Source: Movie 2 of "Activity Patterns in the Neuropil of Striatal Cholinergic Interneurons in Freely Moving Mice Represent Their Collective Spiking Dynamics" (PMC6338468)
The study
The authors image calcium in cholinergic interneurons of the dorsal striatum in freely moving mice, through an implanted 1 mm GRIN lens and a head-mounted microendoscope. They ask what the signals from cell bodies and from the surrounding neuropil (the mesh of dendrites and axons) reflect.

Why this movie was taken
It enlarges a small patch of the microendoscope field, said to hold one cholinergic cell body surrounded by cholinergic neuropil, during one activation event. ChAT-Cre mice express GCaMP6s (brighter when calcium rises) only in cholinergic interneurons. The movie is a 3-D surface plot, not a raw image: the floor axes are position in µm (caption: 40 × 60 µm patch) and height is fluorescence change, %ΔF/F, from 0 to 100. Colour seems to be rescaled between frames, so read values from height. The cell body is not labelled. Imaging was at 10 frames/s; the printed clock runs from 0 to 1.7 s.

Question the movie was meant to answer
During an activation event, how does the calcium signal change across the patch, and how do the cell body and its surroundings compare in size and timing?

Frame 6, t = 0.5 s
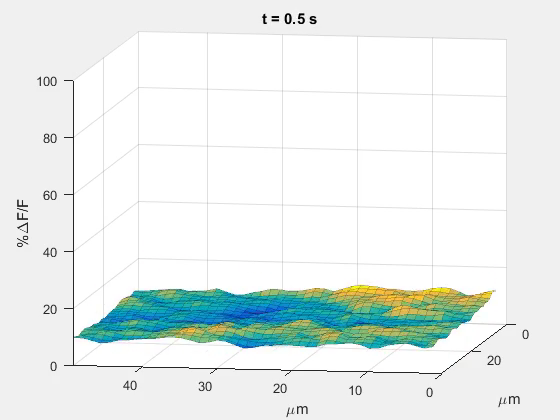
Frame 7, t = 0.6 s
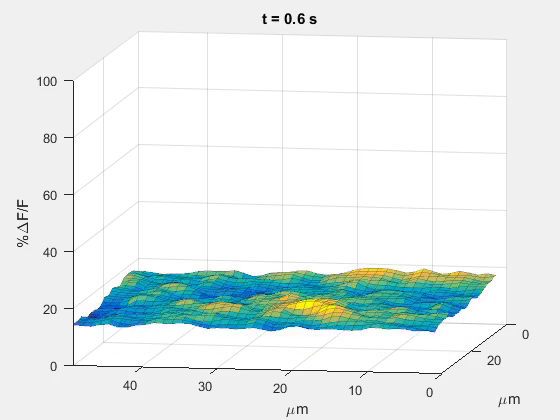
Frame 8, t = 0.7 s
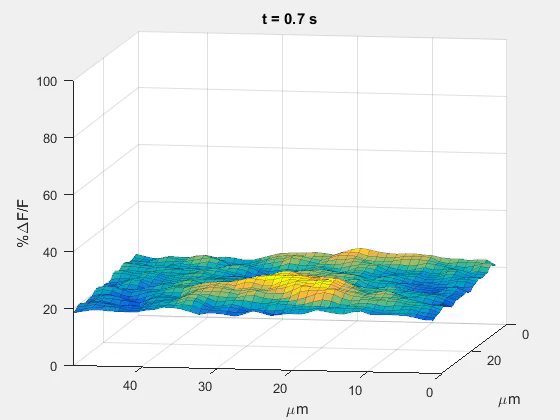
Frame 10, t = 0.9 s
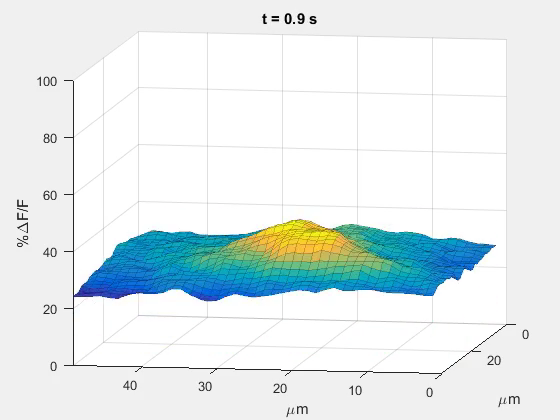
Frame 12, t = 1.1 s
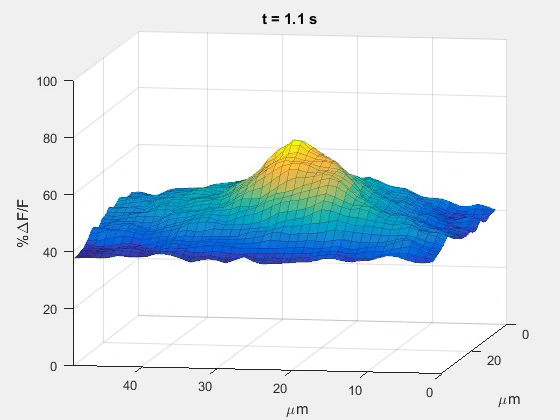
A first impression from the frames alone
Neuropil far from the soma rises with it, gaining about half as much, with no resolvable lead and no travelling front. Seen: ΔF/F lifts across the whole patch at 0.5-0.6 s. The edges go from about 5-10% to about 51-65% by 1.7 s, while the mound reaches at least 100%. The gain ratio is about 1.5:1 early and about 2:1 from 1.0 s. Established: only cholinergic cells express GCaMP6s, and their axons are very dense. Inference: the patch-wide signal probably reports synchronous recruitment of many cholinergic processes, so neuropil could serve as a readout of population activity. Scattered somatic light, a shared brightness change and brain movement are alternatives.

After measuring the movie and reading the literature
Cell body and surroundings brighten together in striatum
When one striatal cholinergic nerve cell lights up, the mesh of cholinergic fibres around it lights up within about a tenth of a second and about half as strongly, which the paper itself shows and explains as the summed activity of many such cells.

Two results narrow the claim. The patch edges are not far from the soma in optical terms: around one bright cell body in Movie 1, 24-30% of its excess gain remains 17-23 um away, about where the Movie 2 edges lie. And 'no lead' holds only for raw height in 1 of 1 Movie 2 event; in Movie 1 the soma passes 10% of its rise after its annulus in 16 of 22 soma-events, including 6 of 6 clearly active ones.

What is seen in Movie 2 is one event, looped. Reading height without colour, the edges rest at about 6-9%, rise by 2.5 at 0.5 s against a scatter of about 0.5, and reach 50-64% by 1.7 s. The mound is clipped at the 100% limit. Its gain is 1.3-1.45 times the surround at 0.5-0.8 s and about twice from 1.0 s. At 0.5 s the soma area has risen as much as the patch beyond 15 um, 3.3 against 2.6, although that frame is captioned 'Only neuropil elevated'. Once the surround is subtracted, the soma's own signal lags the edges by about one frame. All 7 edge sections reach half-rise within 0.04 s, so no front is resolved; a fast wave is not excluded.

The background itself is not just soma halo. In 3 of 3 Movie 1 events, pixels 61-114 um from any of 74 candidate somata gain 41%, 72% and 48%, as much as those near somata. Most listed somata, 16 of 22 soma-events, gain less than their annulus, so 'half as much' belongs to this cell. Half-rise times differ by several frames across the field.

The best explanation is a collective cholinergic background with one cell on top. That the background is dendrites and axons is inferred: the paper's slice figures support a spike-driven dendritic signal (Figs 7 and 9), but axons are not ruled out, and unseen somata or a shared brightness change cannot be excluded without a control fluorophore. Motion is unlikely where tested, with shifts of 0-0.2 px.

The source paper reports this. Fig. 1E uses this event, Fig. 2 has the soma-free control, Fig. 3 the timing, and the Discussion the mean-field reading. A printed reviewer comment already questions the lead, and a later paper restates the synchrony. The finding is real, ordinary for this preparation and already published.

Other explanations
1. Halo of the patch's own soma: about 5% as the main cause, but a real contributor. For: 24-30% of the excess remains at 17-23 um; taken at face value this would make roughly a quarter to a third of the Movie 2 edge gain (inference; display values of one soma in two events). Against as the main cause: halo falls to background by about 60-70 um while the background stays 41-72%, and the soma-to-edge ratio changes.
2. Out-of-focus light from many unseen somata: about 10%. These movies cannot separate it. The paper's argument is anatomy and faster annulus decay (2.32 against 4.35 s).
3. Motion: about 2%. Shift 0-0.2 px between rest and peak in 2 of 2 events tested, in Movie 1 only; the surface plot cannot be tested.
4. Blood flow or lamp change: about 3%. Against: gain differs between regions and events. The near-equal gain at all distances is also what a shared change would give, so this is weakened but not excluded; no control fluorophore exists.
5. Display artefact: colour is rescaled per frame, but edges were read from height.

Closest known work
PMC6338468 (source, opened) is the nearest: same event, same superposition and collective readout. It differs in stating a neuropil lead, which this patch shows only after subtraction. Nothing in the finding is left as new; only that mismatch between the caption and this example remains.
PMC10611775 (opened, passages): same group, restates synchrony across the striatum, adds occasional directional spread and acetylcholine release waves at larger scale.
PMC5519560 (opened, passages): mouse visual cortex, two-photon; neuropil coherent to at least 200 um. Different cells and method.
PMC5823956 (search listing only): neuropil light contaminating soma signals.

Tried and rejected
Surface reconstruction from colour is usable for flat early frames, but from about 0.8-0.9 s it pushes the peak to the back edge, so late soma values use the silhouette and an assumed depth. The apparent shift of the mound between 0.6 and 1.0 s was not trusted for the same reason. Back-right height at t=0 (16.9) is an edge-detection error, replaced by hand with 9.2. Event 3 of Movie 1 has several peaks: used for size, not timing. Movie 1 frame interval was not verified, so its lags are in frames. Its intensities are display values, so its gains are approximate. The 74 candidate somata are an automatic, liberal list, unchecked by eye; the 11 used for timing were hand-listed. A first test of distant pixels against only those 11 was replaced by the stricter one.

